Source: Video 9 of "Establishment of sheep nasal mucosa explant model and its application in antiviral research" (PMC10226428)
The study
The authors culture 8 mm discs of nasal mucosa from 6-month-old lambs (inferior nasal concha, respiratory area) at an air-liquid interface on transwell membranes, check the condition of the tissue over time in culture, and then use the explants for infection and antiviral tests.

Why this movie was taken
It appears to belong to the set of videos checking the cilia of cultured explants. At different culture times an explant was folded so that the ciliated surface faced outward, and the fold was filmed by ordinary light microscopy. There is a single view, with no fluorescent marker; the colours are those of transmitted light. The file has no descriptive caption and no label in the frames seen, so the culture time of this explant is unsure (other assays sampled 6 h to 11 days), and no treatment is stated. Frame interval, magnification and scale are not given.

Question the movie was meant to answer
Is there ciliary movement along the folded edge of the explant, and if so, where and what does it look like?

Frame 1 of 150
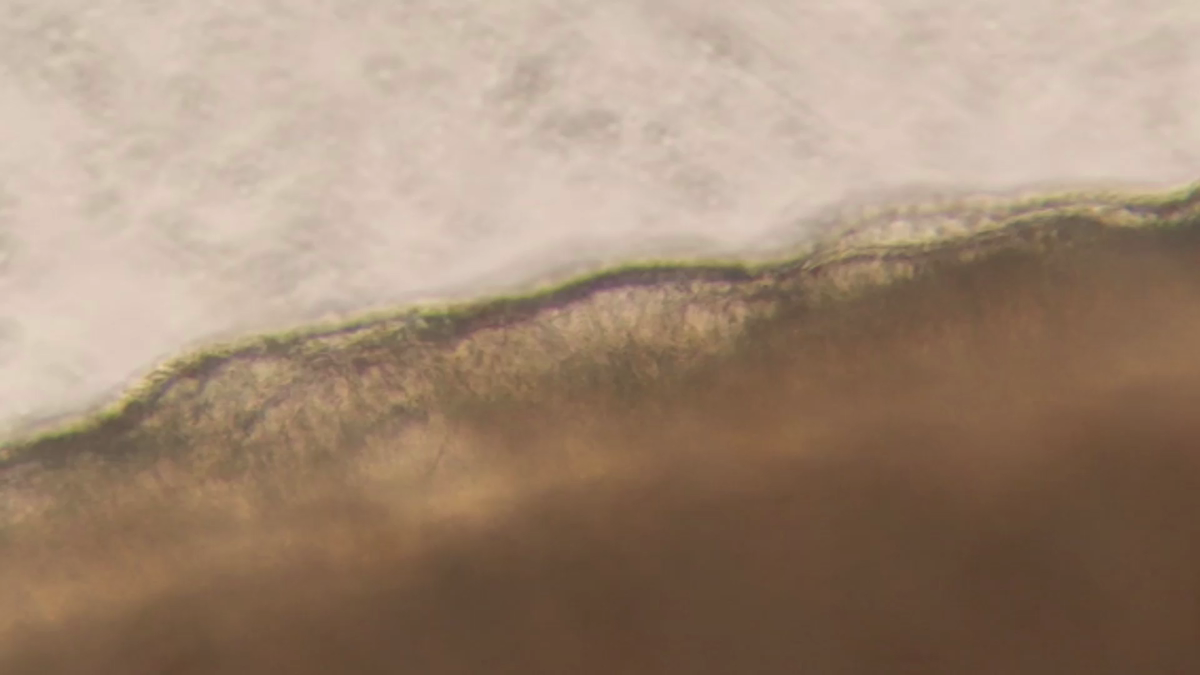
The respiratory mucosa of the lamb's nose is folded here so that its airway surface forms the free edge, with the fluid outside and the thick, light-blocking connective tissue behind it. In such mucosa generally, a pseudostratified epithelium of ciliated, mucus-secreting and basal cells rests on a lamina propria. Each ciliated cell carries a dense tuft of motile cilia, in which ATP-driven dynein arms slide microtubule doublets past one another and bend the shaft. Neighbouring cilia beat slightly out of phase, many times a second, and the resulting metachronal waves push mucus and trapped particles along. Beating therefore tests whether the ciliated cells in culture still have energy, intact axonemes and a working surface.

At this moment the epithelium still forms an unbroken border along the fold, and the paler, finely streaked zone beneath it is probably columnar cells seen from the side. A thin fringe covers the outer surface, and on the slope of one bulge it breaks into short, fine, slanted striations, as expected of packed cilia caught in mid-stroke, although mucus or an optical edge effect could contribute. One still image cannot show beating; the test is whether this fringe changes while the cell border beneath it stays put.

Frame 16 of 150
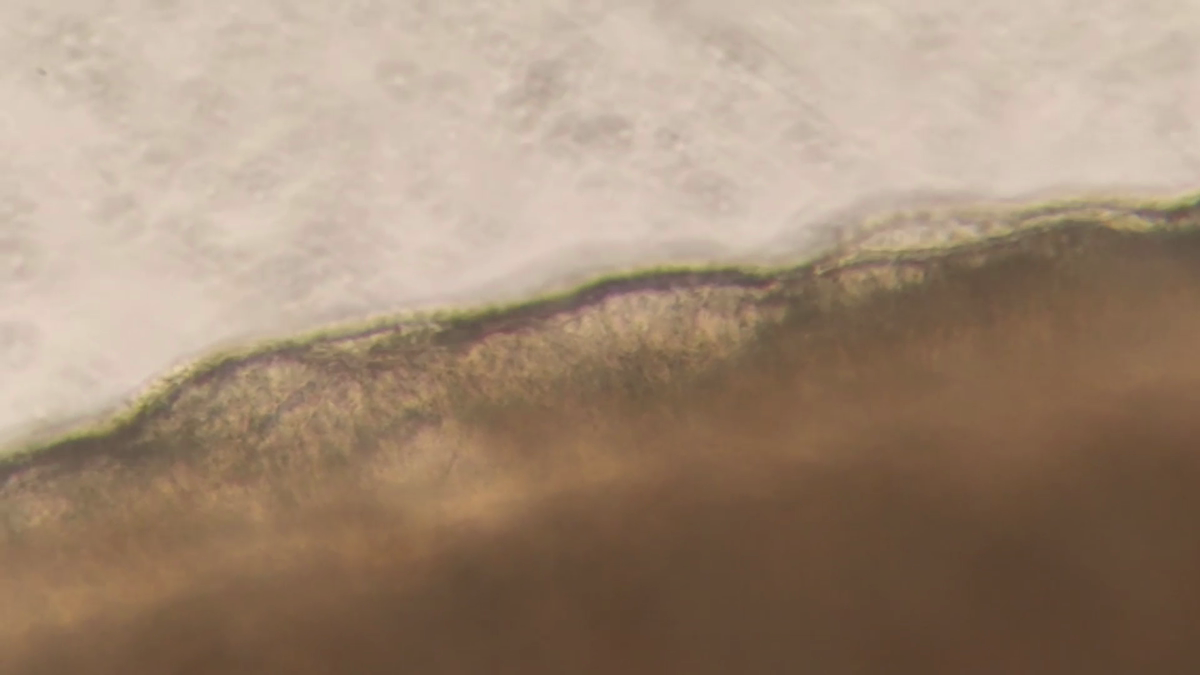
The ciliated cells along the whole fold are very likely beating. The surface fringe changes from one frame to the next everywhere along the border, most strongly where slanted striations break up and re-form on the slope of the lower bulge, while the cell border beneath keeps its contour. Patches only a little way apart change independently, and the tissue deep to the border stays almost constant. Cilia passing through different phases of the stroke would produce this, with dynein bending each shaft and the cell body serving as a fixed anchor. A change of focus would instead act slowly and on the whole border together. Passive fluttering cannot be excluded, and neither a beat rate nor a travelling metachronal wave can be read.

The explant itself stays put: it and the marks in the background shift together by the same amount, so the view is moving rather than the tissue being carried or pushed. The epithelium stays continuous, with no cells seen detaching.

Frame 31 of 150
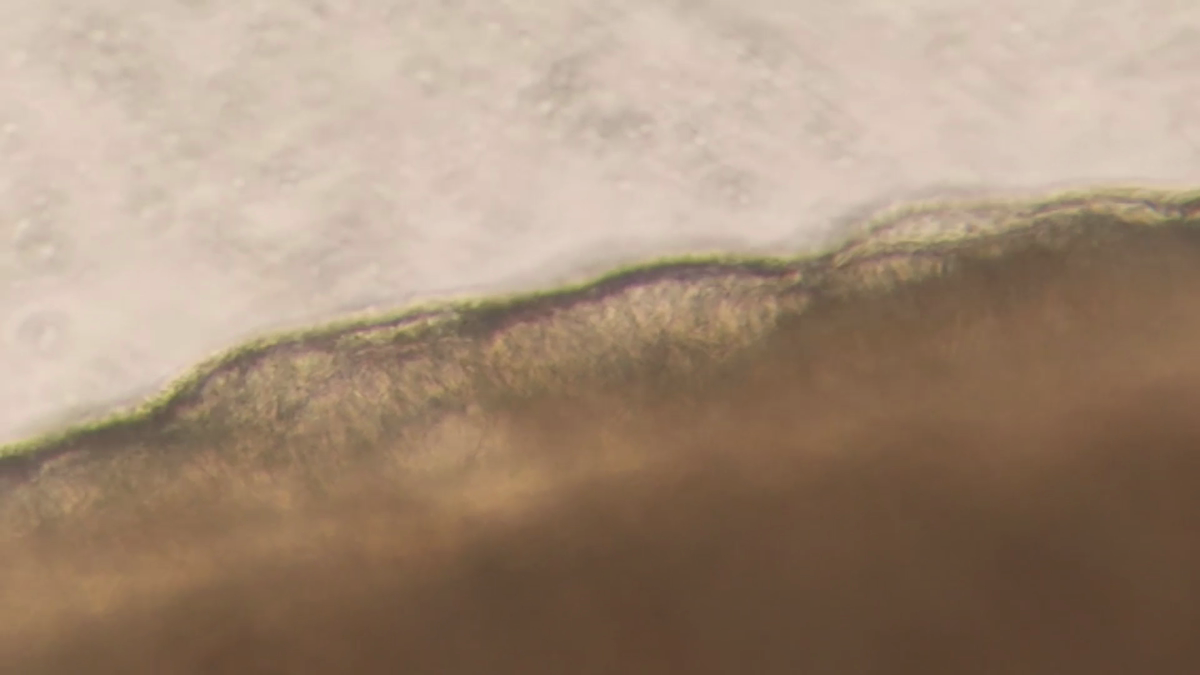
The ciliated cells very likely keep beating all along the fold, most visibly on the slope of the lower bulge. There the short slanted striations in their fringe blur and sharpen again from frame to frame, while the cell border beneath stays smooth and continuous. These changes come and go without accumulating, as sparsely sampled, repeated bending strokes would look. Fine streaks just under the border flicker too, probably because part of the ciliated surface is seen obliquely there, whereas deeper tissue hardly changes. No stroke direction or rhythm can be followed.

The fluid is moving as well. A tiny dark particle, probably debris, travels far out from the tissue toward the upper end of the fold, at a steady pace and without turning back. Such a current could come from ciliary pumping, but at that distance convection would serve equally well. The explant does not move relative to the fixed background marks; both shift with the view. The epithelium shows no gap or visible cell loss.

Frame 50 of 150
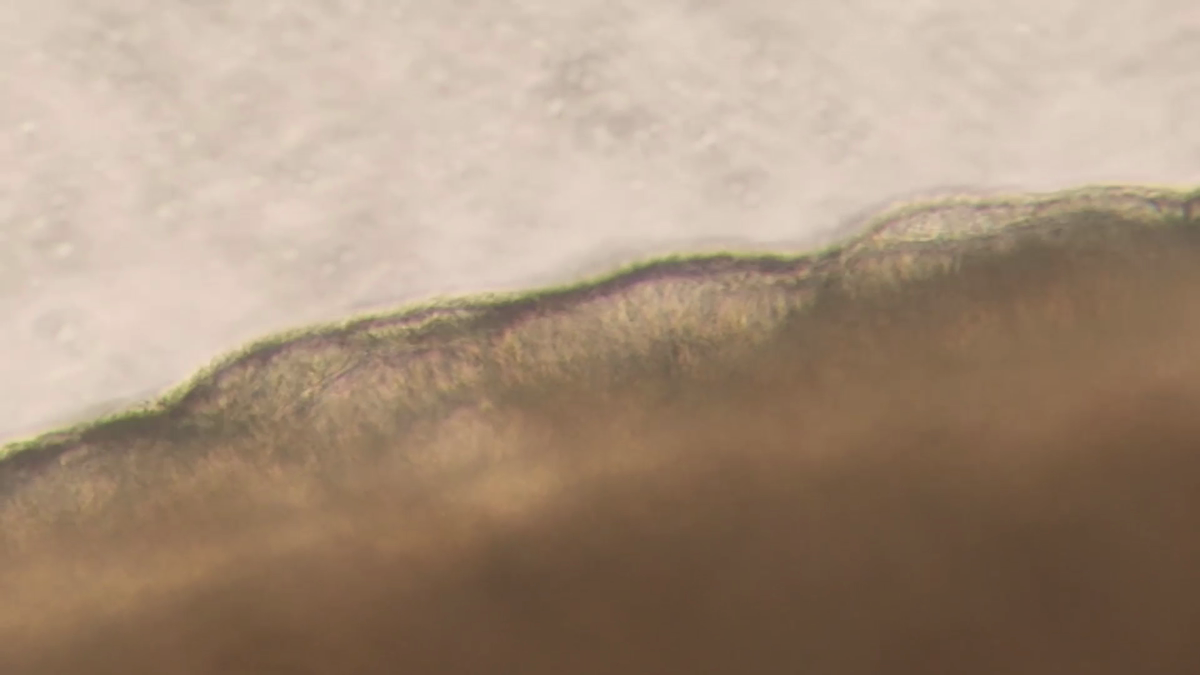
Ciliated cells along the whole border very likely go on beating. Their fringe looks nearly smooth at some moments and broken into short slanted tufts at others, clearest on the lower bulge and at its foot, while the cell border keeps its outline. No stroke direction, rate or travelling wave can be followed.

The fluid far out from the tissue keeps moving toward the fold's upper end. A large blurred body in two pieces, probably mucus or debris out of focus, comes in beyond the fold's lower end and drifts that way, at about the pace of the earlier particle or a little slower. The current is therefore broad, which does not single out the cilia as its driver.

The explant shows no sign of tilting or settling. Fine oblique streaks and a crease-like line sharpen beneath the border of the lower bulge and then persist, while the inner contour of the small bulge near the upper end fades. The whole view shrinks slightly at the same time, so a new focal level explains this better than cells or tissue changing shape. The epithelium stays continuous, with no visible shedding.

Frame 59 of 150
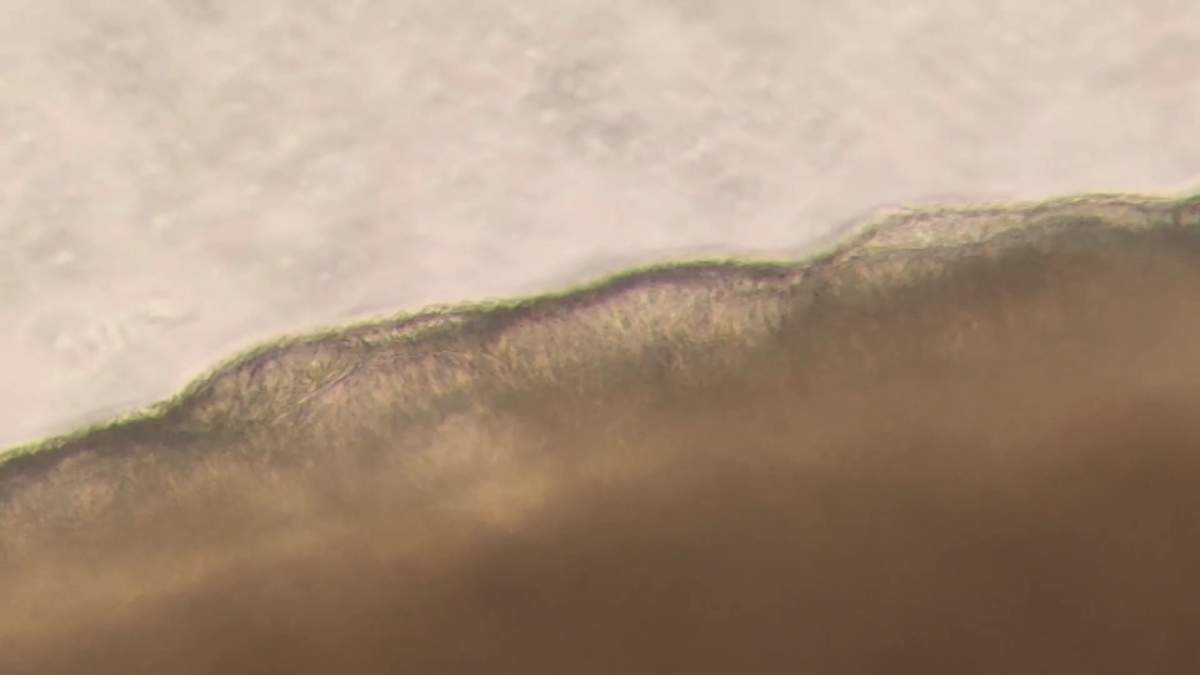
The ciliated cells very likely keep beating along the whole border, including where the middle bulge slopes down to the hollow beside it. Their fringe shifts between a nearly even rim and short, uneven tufts, while the cell border beneath keeps its shape. The flicker builds toward nothing and each patch follows its own course, as repeated strokes sampled too sparsely would look; refocusing would change the border as a whole.

A loose cluster of material, probably mucus or cell debris, enters the fluid near the foot of the lower bulge and is carried along the outside of that bulge toward the upper end of the fold. It is blurred at first and grows more distinct as it comes into focus. It goes the same way as the more distant material before it, so the current also runs closer to the ciliated surface. Beating cilia could drive it, but so could fluid already in motion.

The explant stays still relative to the background. The oblique streaks and crease under the lower bulge persist and sharpen somewhat, which fits a fixed surface fold seen at a changed focus. The epithelium remains continuous, with no cells seen leaving it.

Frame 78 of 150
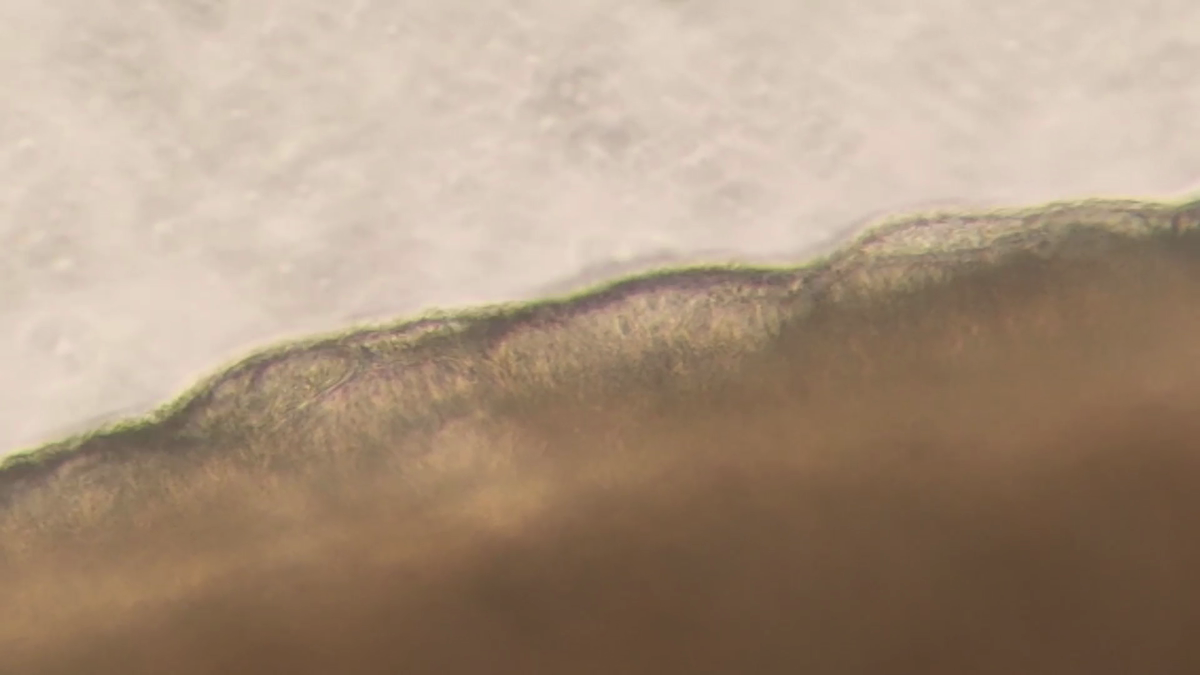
The fluid beside the epithelium keeps flowing along the fold, and beating cilia are a plausible driver. The loose cluster, probably mucus or shed debris, travels from beside the lower bulge, past the hollow, to the slope of the middle bulge. It advances in one direction without pausing and comes to lie just outside the ciliated fringe, while the explant and the fixed background marks hold still relative to each other, so stage movement cannot explain it. It sharpens, darkens and then fades, probably by passing through the focal plane.

In healthy airway epithelium, coordinated effective strokes push fluid one way along the surface. That fits, but a drifting cluster could also be carried by convection or by fluid settling after the fold was made. The fringe still varies between smooth and tufted along the whole border, without resolvable strokes. The epithelium remains continuous, with no cells seen detaching.

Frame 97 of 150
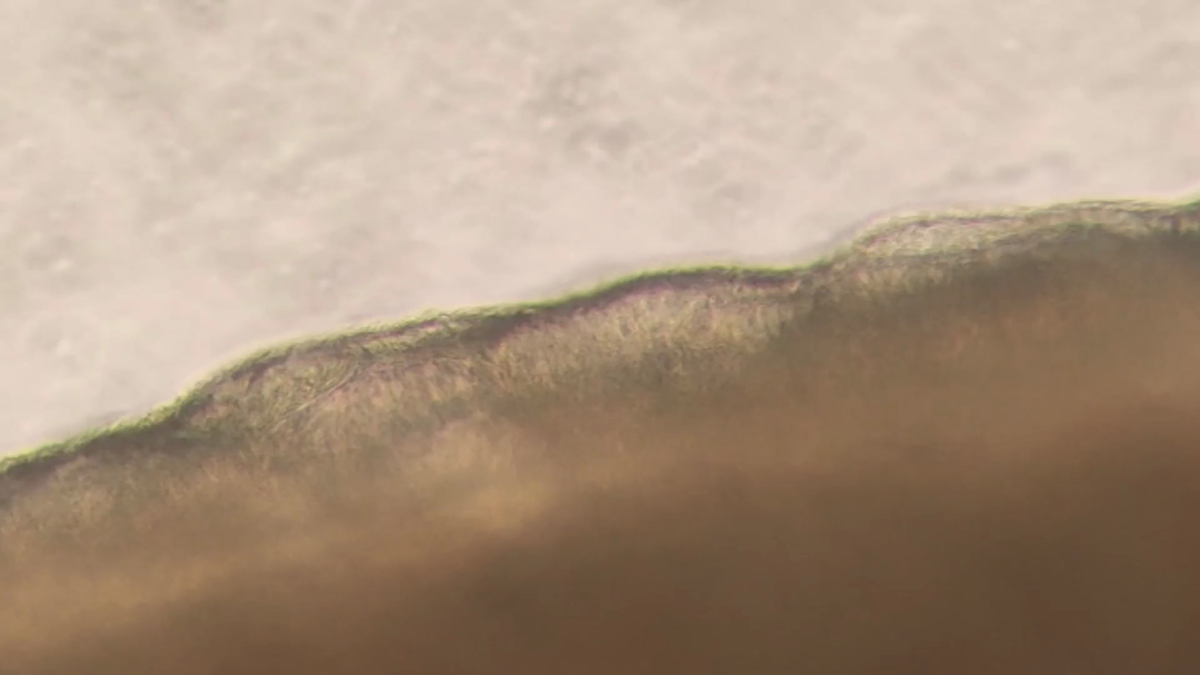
Fluid next to the epithelium keeps flowing along the fold toward its upper end. The loose cluster, probably mucus or shed debris, passes over the crest of the middle bulge, crosses the hollow and rises over the small upper bulge. It never stops or turns back, but it slows by about a third while it skims the fringe over the crest and hollow, then quickens as it lifts away from the surface. The explant and background marks stay still relative to each other.

Sustained one-way travel close to the surface fits a current maintained by coordinated ciliary strokes. The slowing does not add to that case: in cilia-driven flow over human nasal samples, tracer speed falls with distance from the cilia (PMC5510807), whereas this cluster was slowest when nearest. Shelter in the hollow, contact with the cilia or mucus, or an outside current dragged back by the wall could each explain it. As the cluster moves off it becomes fainter and more streaked, through shear or loss of focus.

The fringe flickers finely along the whole border, with no resolvable stroke or metachronal wave. The cell border keeps its shape, with no visible shedding.

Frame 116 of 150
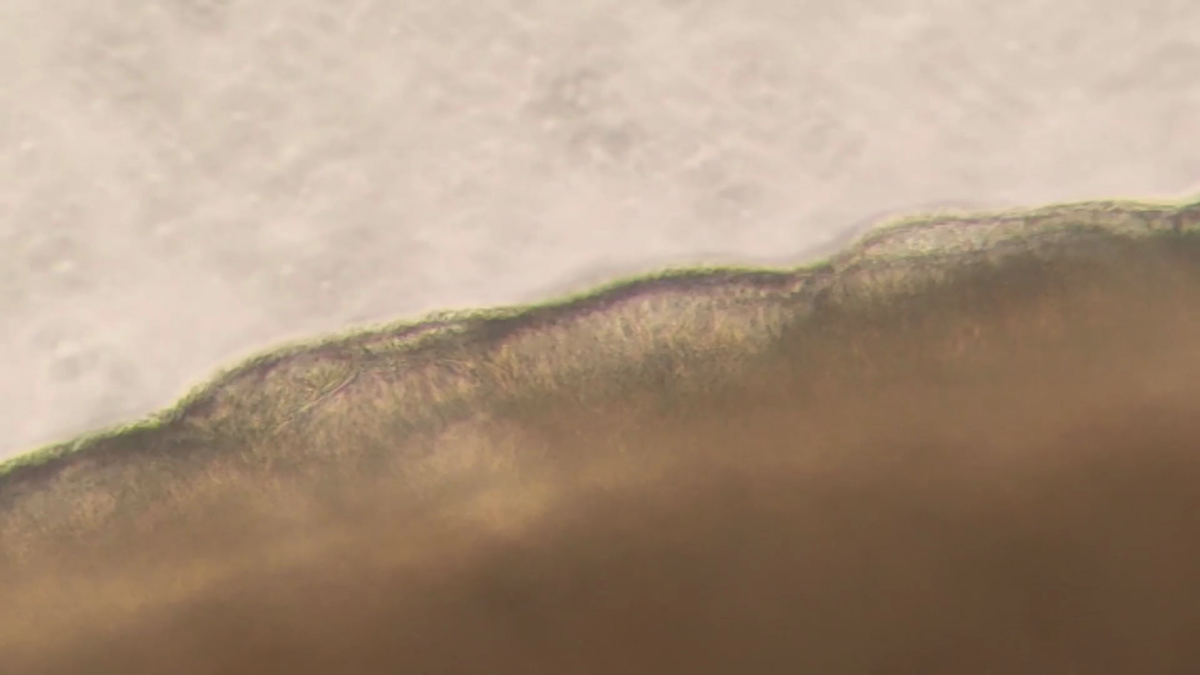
The fluid keeps moving along the fold toward its upper end, in a stream that reaches well beyond the layer beside the cilia. The loose cluster passes the small upper bulge and leaves the view. Meanwhile a tiny particle, faint and bright at first and then dark as its focus changes, travels the same way well out from the tissue and is still in sight beside the upper bulge. Near the end a large blurred round body, probably mucus or shed debris, comes in beside the fold's lower end and follows the same course. The explant stays still relative to the background marks.

The small particle goes slightly faster than the cluster although it lies farther from the surface. Cilia can set a deep body of fluid moving, but a broad stream that is no slower farther out fits convection or settling at least as well, so ciliary propulsion gains little support.

The ciliated cells very likely still beat: their fringe alternates between granular tufts and a smoother rim along the whole border, clearly so at the foot of the lower bulge, without resolvable strokes. The border beneath stays continuous, with no visible shedding.

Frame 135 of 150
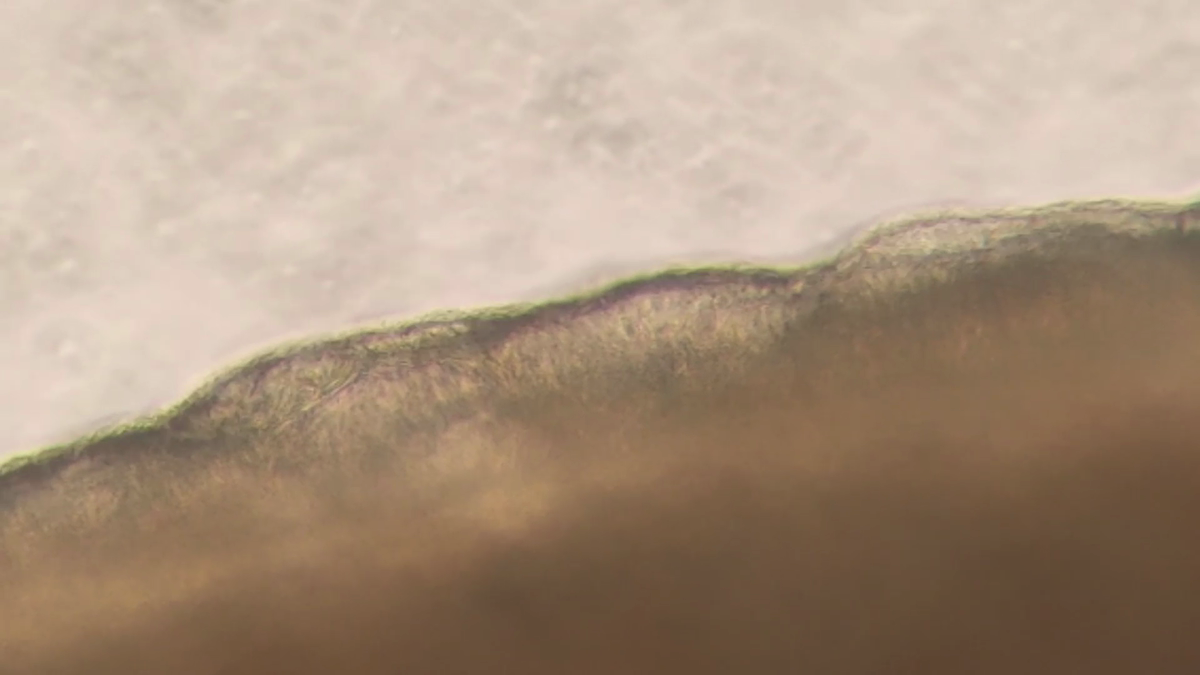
The fluid still flows along the fold toward its upper end. The large blurred round body, probably mucus or shed debris outside the focal plane, moves from beside the foot of the lower bulge, along the outside of that bulge, to the hollow beyond it, where it is still visible though faint. Its pace is nearly constant. The tiny dark particle farther out meanwhile passes the upper bulge and is lost, probably out of focus. Fixed background marks and the explant barely move relative to each other. The round body follows much the same course as the earlier cluster and at a broadly similar pace, so the current is persistent. That suits steady ciliary pumping, but continuing convection would carry particles the same way, so the driver is still unproven.

The ciliated cells very likely go on beating along the whole border: at the foot of the lower bulge, for example, their fringe alternates between rough tufts and a more even rim, again without resolvable strokes. The crease and streaks beneath stay in place with only small changes in sharpness, supporting a fixed surface fold rather than moving cells. The epithelium remains continuous, with no visible shedding.

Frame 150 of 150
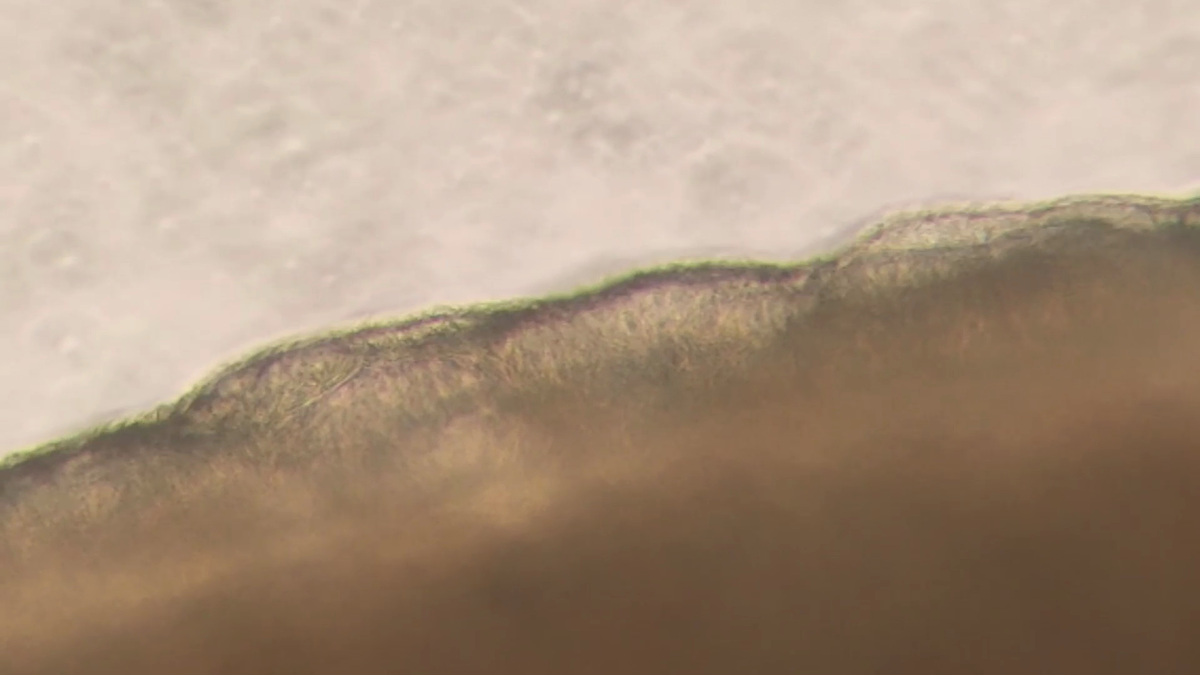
The fluid continues to flow along the fold toward its upper end, both near the cells and far from them. The large blurred round body crosses from the hollow to the crest of the middle bulge, slowing slightly. A smaller dark body, probably mucus or debris, moves up along the fold well out from the lower bulge and is still in view at the end. The two go at nearly the same pace although the dark one lies several times farther from the border. Ciliary pumping or bulk convection could each explain a current this deep, but its near-uniform speed does not point to the ciliated surface as the only driver. The explant and background marks stay still relative to each other.

The ciliated cells very likely still beat. Their fringe varies between an even rim and fine tufts along the whole border, which itself keeps its contour, but no stroke or metachronal wave is resolved.

Over the whole movie, fast, patch-by-patch fringe flicker over a steady border makes ciliary beating very likely, while the one-way flow supports it only weakly. The epithelium remains continuous, with no visible shedding. Beat frequency and effective-stroke direction would need faster, sharper imaging, and the flow's driver a cilia-arrested control.

